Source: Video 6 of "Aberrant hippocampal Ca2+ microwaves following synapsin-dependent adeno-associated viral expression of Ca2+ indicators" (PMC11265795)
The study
The authors express genetically encoded calcium indicators in mouse brain with common adeno-associated virus (AAV) injections and record neuronal activity in vivo by two-photon microscopy. They compare brain regions, indicators, viral doses, times after injection and laboratories.

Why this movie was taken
It is the CA3 example, for comparison with other hippocampal regions and neocortex. A mature wildtype C57BL/6 mouse was injected in the hippocampus with AAV1 carrying GCaMP6s under the synapsin promoter (a neuronal promoter) and imaged about 7 weeks later, in stratum pyramidale (the cell body layer). Single greyscale panel: GCaMP6s fluorescence, brighter when calcium rises. Excitation 940 nm, acquired at 30.206 frames/s and played at 5 times acquisition speed; the real interval between frames of this file is not stated, and no clock is printed. Field of view about 600 x 600 µm (about 3 µm per pixel if the full field is shown). No stimulus or drug is mentioned for this recording.

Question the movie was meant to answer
What does calcium activity in CA3 look like, in space and over time, some weeks after this viral expression of the indicator?

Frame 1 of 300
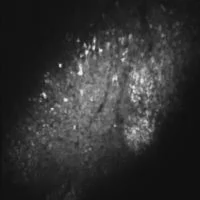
The tissue is hippocampal CA3, where pyramidal neurons pack their cell bodies into stratum pyramidale. These cells receive dentate mossy fibre and entorhinal input, and they excite one another through recurrent collaterals while local interneurons restrain them. In healthy CA3, firing is usually sparse: spikes open voltage-gated calcium channels, calcium enters the soma, and pumps and exchangers clear it. GCaMP6s reports these rises with a decay of around a second or more, but it also binds calcium, so weeks of strong viral expression could alter the signalling it measures. The recording asks whether calcium rises in scattered single cells or in groups of neighbours, and whether such activity stays put or spreads.

At this moment the labelled population is uneven. Scattered neurons stand out individually along one margin, as expected from sparse firing, while much of the middle gives a diffuse signal, probably from neuropil and weakly fluorescent somata, crossed by dark strips that are probably blood vessels. Beyond these strips, many adjacent small profiles are bright together in a patch roughly 100 by 250 µm, with a dimmer gap partway along. This patch could be neighbours sharing high calcium, or simply denser expression or better focus; only its change over time can separate these.

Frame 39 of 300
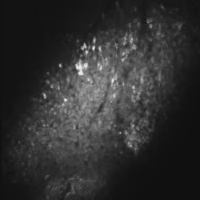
The bright patch was a transient group rise in calcium, which settles the question left open at the start: its neurons change brightness while the neighbouring vessels keep their shape and position, so denser expression or better focus cannot explain it. The end of the patch nearer the scattered active cells only falls. Neurons at the opposite end first brighten further, with the peak passing through them toward the outer tip over about the first 20 frames, before they too fade and leave a few bright stragglers. A rise at one end during a fall at the other is what activity travelling through adjacent neurons would give; staggered calcium clearance alone would not produce it.

Elsewhere, a bright neuron near the scattered-cell margin is joined stepwise by immediate neighbours until a tight cluster stays lit, and several cells between the vessels rise too. A separate area at the far lower edge of the tissue brightens gradually. Recurrent excitation could recruit neighbours this way, but such compact, lingering groups differ from sparse CA3 firing; calcium handling altered by the indicator is a possible contributor, untested here.

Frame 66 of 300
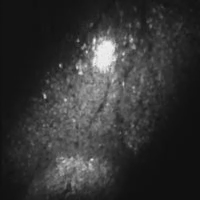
CA3 now produces two local calcium events that spread differently. Near the scattered-cell margin, a few adjacent neurons rise first, with thin, process-like streaks brightening beside them. Slow recruitment then gives way to a steep rise that merges cells and neuropil into one near-saturated focus, about 65 by 100 µm. Its neighbours do not follow: the earlier tight cluster fades to a few cells, and the former patch beyond the vessels dims further.

At the lower edge, the gradual brightening becomes a wave. Its front advances roughly 60 µm into the tissue, with its brightest cells along the leading border, while the vessel there stays put. This strengthens the case for travel over staggered clearance. Even at the acquisition frame rate, this front would move far slower than axons conduct spikes, so stepwise recruitment is likelier, perhaps through local excitation, potassium or glutamate build-up, or indicator-altered calcium handling. The movie cannot separate these.

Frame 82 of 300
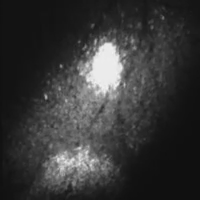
The focus near the scattered-cell margin is now a second travelling event, so high calcium there is no longer confined to the first group. Its front recruits neurons and neuropil deeper into the tissue, advancing about 60 µm and covering the upper end of the central vessel. It also widens to roughly 105 µm, while its end nearest the margin stays put and tapers. The earlier tight cluster merges into a brighter haze as the flank reaches it, whereas isolated active cells farther away remain separate. This one-sided spread suggests contact-range recruitment, perhaps with recovery behind the front; display saturation hides individual cells and any decline in the core.

The lower wave also advances, by about 30 µm centrally, as cells at its origin dim. Rise ahead with recovery behind now makes a moving calcium band, not just an enlarging active area. The two fronts approach each other but remain separated by tissue that has not joined either, consistent with independent starting sites. Several brief jolts move the whole tissue by up to about 6 µm, probably because the animal moves, but the upper front's advance is far larger and the two fronts move in opposite directions, so recruitment is real.

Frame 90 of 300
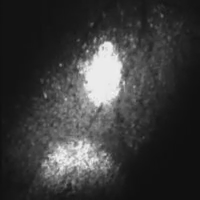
Both calcium waves keep recruiting fresh tissue toward each other, and the upper one now also shows recovery behind its front. Its leading edge moves about 40 µm deeper along the central vessel, while the end near the scattered-cell margin narrows and individual profiles reappear there. Calcium in the first-recruited cells has therefore probably begun to fall, supporting the recovery that saturation hid earlier. The core is still saturated, so neurons there stay loaded longer than the front takes to pass, through sustained firing, slow clearance or slow GCaMP6s decay.

The lower wave advances about 30 µm, not far behind, and its cells brighten as its origin dims further. Compared with the interval before, the lower wave has sped up most, so both sites now spread at similar rates; brightening behind the lower front, still a patchwork, makes its edge harder to place. About 90-100 µm of tissue still separates the fronts, and its neurons show no comparable rise, so each front still recruits mainly at its edge.

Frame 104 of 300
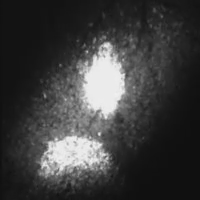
The lower wave intensifies more than it travels: neurons and neuropil that were a patchwork of high and moderate calcium now rise together almost to display saturation. Its front gains about 20 µm and sharpens from a ragged border into a smooth arc, suggesting that recruitment there became nearly complete, while the cells behind keep dimming. One neuron about 20 µm ahead of the front lights up first faintly, then strongly, and a few smaller profiles follow along the border. Recruitment is therefore not purely edge-to-edge: some cells probably receive enough synaptic drive, or are excitable enough, to rise early.

The upper wave advances roughly 30 µm, at about half its earlier pace per frame, mainly along one side of the central vessel, where it narrows to a point. Perhaps the vessel or uneven excitability hinders its other side. At its origin, more individual profiles re-emerge, extending the recovery. The fronts are now about 75 µm apart at their closest, with most tissue between them still unrecruited.

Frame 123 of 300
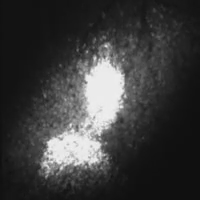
The two calcium waves meet, as neurons in the tissue separating them are recruited and join the fronts. For the first half of this interval the upper front creeps deeper as a compact edge while the lower one barely moves, with a few cells just ahead of it brightening. Then many cells across the narrowest part of the gap rise within a few frames, starting near the upper front and leaving dim cells among them. This patchy bridge, roughly 50 µm wide, suggests neurons reach threshold individually, perhaps because both fronts now supply excitation, potassium or glutamate; the movie cannot show whether their inputs add.

Spread remains selective. The upper wave's flanks hardly widen, dim tissue beside the bridge stays unrecruited, and so do most cells where the fronts lie farther apart. Recovery continues at the upper origin, where the saturated core retreats about 25 µm and more profiles separate. If recovered cells are refractory, the waves should die out after meeting, which later frames can test.

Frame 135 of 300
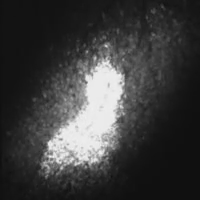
The two waves fuse into one continuous band of high calcium, as most of the dim cells left in the bridge rise between the fronts. The narrow gap fills first, and recruitment then straightens the notch on the side facing the broad hazy neuropil, where it largely stops at a sharp border. On the opposite side, one neuron in the dim tissue beside the bridge brightens early. A faint diffuse rise follows around it, then a patchy group of cells about 40 µm wide. Neuropil input probably builds there before individual neurons cross threshold, so that tissue was late rather than unable to join.

Fusion does not re-ignite the recovering tissue at either origin. The lower wave's rear breaks up into separate profiles, and small gaps open in the upper core, suggesting its calcium is starting to fall from saturation. This fits refractoriness or local depletion behind the fronts, but the sideways recruitment shows that meeting has not yet ended the spread.

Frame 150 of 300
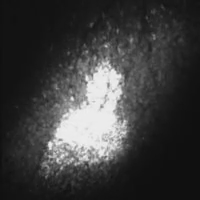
The fused calcium band turns sideways: after the head-on meeting it drives recruitment into fresh tissue on both flanks while recovering at both ends. On the hazy neuropil side, the border bends from a straight edge into an outward bulge, gaining roughly 20-25 µm at a fairly even pace through the interval. The sharp border was therefore a pause rather than a lasting barrier. Separate neurons brighten just ahead of it, again suggesting individual threshold crossing. The opposite flank gains a similar distance but stays patchy, so fewer of its cells join or their calcium rises less.

Behind the bulge, the lower wave's saturated zone withdraws unevenly, by about 10-35 µm, and breaks into a patchwork of neurons. In the upper core, the central vessel reappears as a dark line as the signal around it falls. The upper flank hardly moves, perhaps because its recovering cells no longer supply enough drive. Spread into unrecruited tissue, without re-ignition behind, strengthens the case for refractoriness or local depletion.

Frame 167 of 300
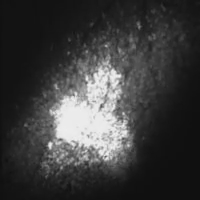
The wave now turns back toward the scattered-cell margin, through tissue that had not yet joined and alongside the upper core. Haze ahead of the bulge brightens gradually at first, then patches of cells rise, and in the last few frames they merge into saturation, gaining roughly 40 µm and engulfing a neuron that was already active. This order again suggests that neuropil input builds up before somata cross threshold together. The bulge's lower side barely moves, so recruitment is strongly directional.

Meanwhile the upper core falls from saturation into separate profiles on both sides of the vessel, and the band's opposite half begins to break up too. The front passes close to this recovering tissue without visibly rekindling it. In excitable tissue generally, waves can curl around refractory areas, which is a plausible reading here.

The patchy opposite flank still creeps outward by about 15–20 µm, with a faint diffuse rise beyond its lower end, perhaps weak drive or out-of-focus activity.

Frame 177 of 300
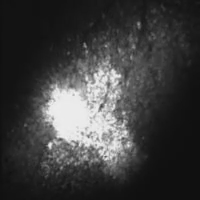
The fused band is now a compact travelling lobe: neurons at its leading side load with calcium while those behind it fall out of saturation. The front gains about 25–30 µm, both toward the scattered-cell margin and outward into the hazy neuropil, and reaches a neuron that was already active ahead of it. Diffuse signal again rises before the tissue saturates. On the trailing side, the solid core retreats roughly 60 µm and breaks into separate profiles around the lower end of the central vessel.

The lobe now runs directly beside the recovering upper core, yet those cells keep dimming. This is stronger evidence for refractoriness or depletion than the earlier near pass, because active and recovering tissue now abut. The wave's path is probably being set by which neighbours have not recently fired.

The diffuse rise beyond the opposite flank brightens and spreads slightly, with a few profiles emerging, so weak recruitment probably continues there. Near the scattered-cell margin, a small group lights up well ahead of the front, which looks like separate activity.

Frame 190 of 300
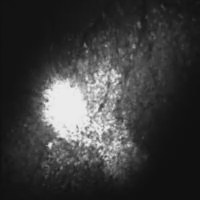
The lobe keeps travelling toward the scattered-cell margin, with recruitment and recovery now nearly in balance, so high calcium moves through the tissue rather than accumulating. Its leading edge gains about 25 µm, a little more slowly per frame than before, but only about 10-15 µm outward into the hazy neuropil. Fine radial streaks brighten ahead of the front, probably dendrites or axons loading before nearby somata. A small dark notch persists as the front passes it, probably a vessel or cells that did not join.

Behind, saturated tissue breaks into separate neurons, and the upper core and opposite flank keep dimming. The lobe's side facing that core withdraws slightly rather than rekindling it, which again fits refractoriness or depletion. The diffuse rise beyond the opposite flank gains little, so recruitment there seems to be stalling. The small group near the margin dims before the front arrives, supporting the earlier reading of separate, brief activity.

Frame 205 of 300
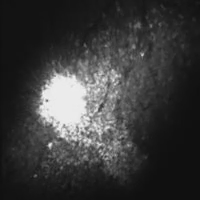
The wave slows a little, yet recruitment still matches recovery: the lobe rounds into an island of loaded neurons without losing saturated area. Its front gains about 15-20 µm toward the scattered-cell margin and a similar or smaller distance into the hazy neuropil, somewhat slower per frame than before, while the solid trailing end retreats by about 25-40 µm into separate profiles. Dimmer tissue recruited earlier keeps falling, so it is the wider active area that shrinks, not the core. Fewer cells, weaker coupling or lower indicator load toward the edge of the pyramidal layer could all slow the front.

The dark notch has filled almost completely, so it was more likely late-joining cells than a vessel, though glare from saturated neighbours could mask a small one. A dark spot on the outer flank persists, perhaps a capillary or an unlabelled cell. The front still stops at the recovering upper core, which keeps dimming.

Far from the wave, one neuron beyond the core and another at the lower margin light up alone without recruiting their neighbours. Isolated activity coexists with the wave, then, and one active cell is not enough here to start another.

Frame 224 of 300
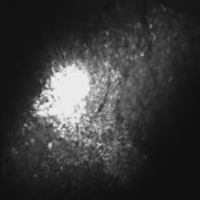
The wave is splitting its direction: neurons keep joining along two edges while the outer flank between them recovers. The main front gains about 25-30 µm toward the scattered-cell margin, so it has not slowed steadily. The solid region also widens by about 10 µm against the recovering upper core. Here the tissue at its border includes cells that saturated with the upper wave and had since dimmed; they now brighten again, most not yet to saturation. This is the first sign that their resistance to rekindling may be wearing off, although glare from the saturated lobe could add to it.

A second edge grows into the hazy neuropil as a narrow tip, gaining roughly 20 µm, mostly in the first half, and then stalls. Several separate cells brighten beyond it, perhaps receiving weak drive without reaching shared recruitment.

Between these edges, the outer flank falls out of saturation soon after being recruited, breaking into a patchwork around the persistent dark spot. Its calcium load was probably smaller or shorter-lived than the core's. The trailing side also opens internal gaps, so recovery now enters the lobe from two sides.

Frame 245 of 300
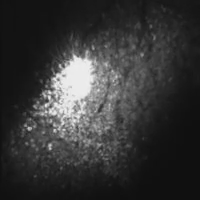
Recovery clearly outpaces recruitment: the lobe contracts to roughly two-thirds of its previous solid area while its remaining front still moves toward the scattered-cell margin. That front gains about 25–30 µm, mostly in one mid-interval burst, then nearly stalls. Its border turns from smooth to spiky as radial streaks brighten ahead of it, probably dendrites or axons, with few new somata beyond; the wave may be reaching the edge of the dense cell-body layer.

Behind it, the solid trailing end retreats about 45 µm, and the outer flank and the narrow tip in the hazy neuropil dissolve into separate neurons. The tip's stall was therefore an end to its spread. Signal now grades from saturated lobe to bright neurons to dim, earlier-recruited tissue, consistent with slow calcium clearance plus GCaMP6s decay.

The edge facing the upper core shifts only about 10 µm, but what it takes is telling: neurons and neuropil there saturated with the upper wave, dimmed, and now reach saturation again, roughly 140 frames after their first load. Recovered tissue can thus rejoin, so any refractoriness or depletion is temporary; deeper parts of the old core keep dimming. One neuron beyond the old tip brightens without starting local spread.

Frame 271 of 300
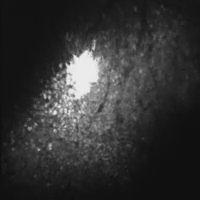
The saturated lobe first loses some area and then holds its size while its position shifts, so recruitment and recovery come back close to balance only in the second half. Along the outer flank, neurons fall out of saturation mostly in the first half, leaving a straighter edge set back about 15-20 µm. On the side facing the upper core, the part nearer the scattered-cell margin gains about 15-20 µm, starting early, whereas the part nearer the central vessel hardly moves and leaves a step. The gained strip had been fully loaded by the upper wave and had dimmed, so more recovered tissue is rejoining. Excitability has probably returned unevenly, with the tissue nearer the vessel, where signal stayed high longer, still lagging.

The front stays nearly stalled, then gains about 15 µm late, as a process-like streak roughly 30 µm long lights up ahead of it, probably a dendrite or axon of a newly recruited cell. The pyramidal layer's edge has therefore not yet stopped the wave. The trailing tip barely retreats, but gaps open beside it and the patchwork behind keeps dimming. Far beyond the central vessel, a faint diffuse rise begins late in tissue that has been dark so far.

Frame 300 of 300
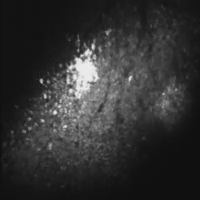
The fused wave is dying out: its front no longer recruits neighbours together, and recovery has begun on the leading side too. Early on, a few cells and process-like streaks light up 30-75 µm ahead, but the dim tissue between them does not fill in. The front then breaks into separate profiles, some ring-shaped as expected when GCaMP stays out of the nucleus, and the solid core shrinks to about a third of its area. The late gain in the last note was thus the end of coherent advance, perhaps because cells here are too sparse or weakly driven. The side facing the old upper core barely moves, and the rekindled strip there is among the last tissue to stay bright, as expected if it was loaded late.

Meanwhile, about 250 µm away, beyond the central vessel, the faint rise grows into a new group: diffuse signal builds over roughly 100 by 130 µm, slowly and then faster, and individual neurons stand out. A lone neuron between the two sites also brightens, but no band connects them, so this is probably an independent start. Over the movie, CA3 repeatedly generates slow, local calcium waves; indicator expression as their cause needs comparison with other recordings.

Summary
CA3 pyramidal neurons excite one another through recurrent collaterals, and inhibition normally keeps their firing sparse. GCaMP6s here reports slow, local waves alongside isolated cell activity. Times are frame numbers, because the real interval is not given. At frame 1 a group beyond the vessels is already active; its peak moves to the far end of the patch by about frame 20 and it fades by about 66. A focus near the scattered-cell margin and a wave from the lower edge then advance toward each other (frames 66–104), meet by 123 and fuse by 135. By 150 the fused band is spreading sideways, then turns back toward the margin while tissue at both origins recovers. By 205 it is a compact island about 140 µm across. It then shrinks, re-enters the edge of tissue the upper wave had used, and stops advancing coherently by 300, when a separate group is rising beyond the vessel. The movie does not show what carries the front; synaptic excitation, potassium or glutamate build-up, or indicator-altered calcium handling are all possible.

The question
The movie clearly answers the descriptive question for this field. Seven weeks after injection, CA3 activity includes repeated waves that recruit nearly all visible tissue within areas of roughly 100–200 µm. They travel slowly, change direction and leave dimming tissue behind, while other areas stay quiet or show single active cells. Frame 90 shows two separate waves, 150 their fused band turning outward, 205 the displaced island, and 300 its decay with a new event. A companion recording of wildtype CA1, about 4 weeks after the same type of virus, also shows compact travelling waves, so CA3 wiring is not required for them. CA3 recurrent connections are in any case sparse and far-reaching (PMC3884140), which fits poorly with an edge that recruits mainly its immediate neighbours. Display saturation hides peak amplitude and single cells in the core. Brief tissue jolts, probably animal movement, cluster at frames 68–93, when spread is fastest; one such bout cannot show a link. The movie cannot show that expression causes the waves, how common they are, or their true speed.

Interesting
First, recovery of excitability is finite. A strip up to about 35 µm wide on the upper core's flank is saturated at frames 90–104, dim at 205, brightening by 224 and saturated again by about 235–260, after earlier resistance to rekindling. This makes any refractoriness or depletion temporary, lasting on the order of 100–150 frames. I am fairly sure of the sequence, less of the mechanism; timed local stimulation behind a wave, with voltage imaging, would test it.

Second, diffuse signal and process-like streaks often brighten before nearby somata saturate (frames 167–190). Synaptic or dendritic input may build before cells cross threshold. I am fairly sure of the order but not the cause, since out-of-focus light could contribute. Soma-targeted GCaMP, glutamate imaging and receptor block would help.

Third, neurons recover unevenly: at frame 300, bright cells stand among dimmer neighbours where the island had been. They may carry more indicator, clear calcium slowly or fire again. I am unsure; single-cell decay measurements with post hoc expression and cell-type staining could separate these.

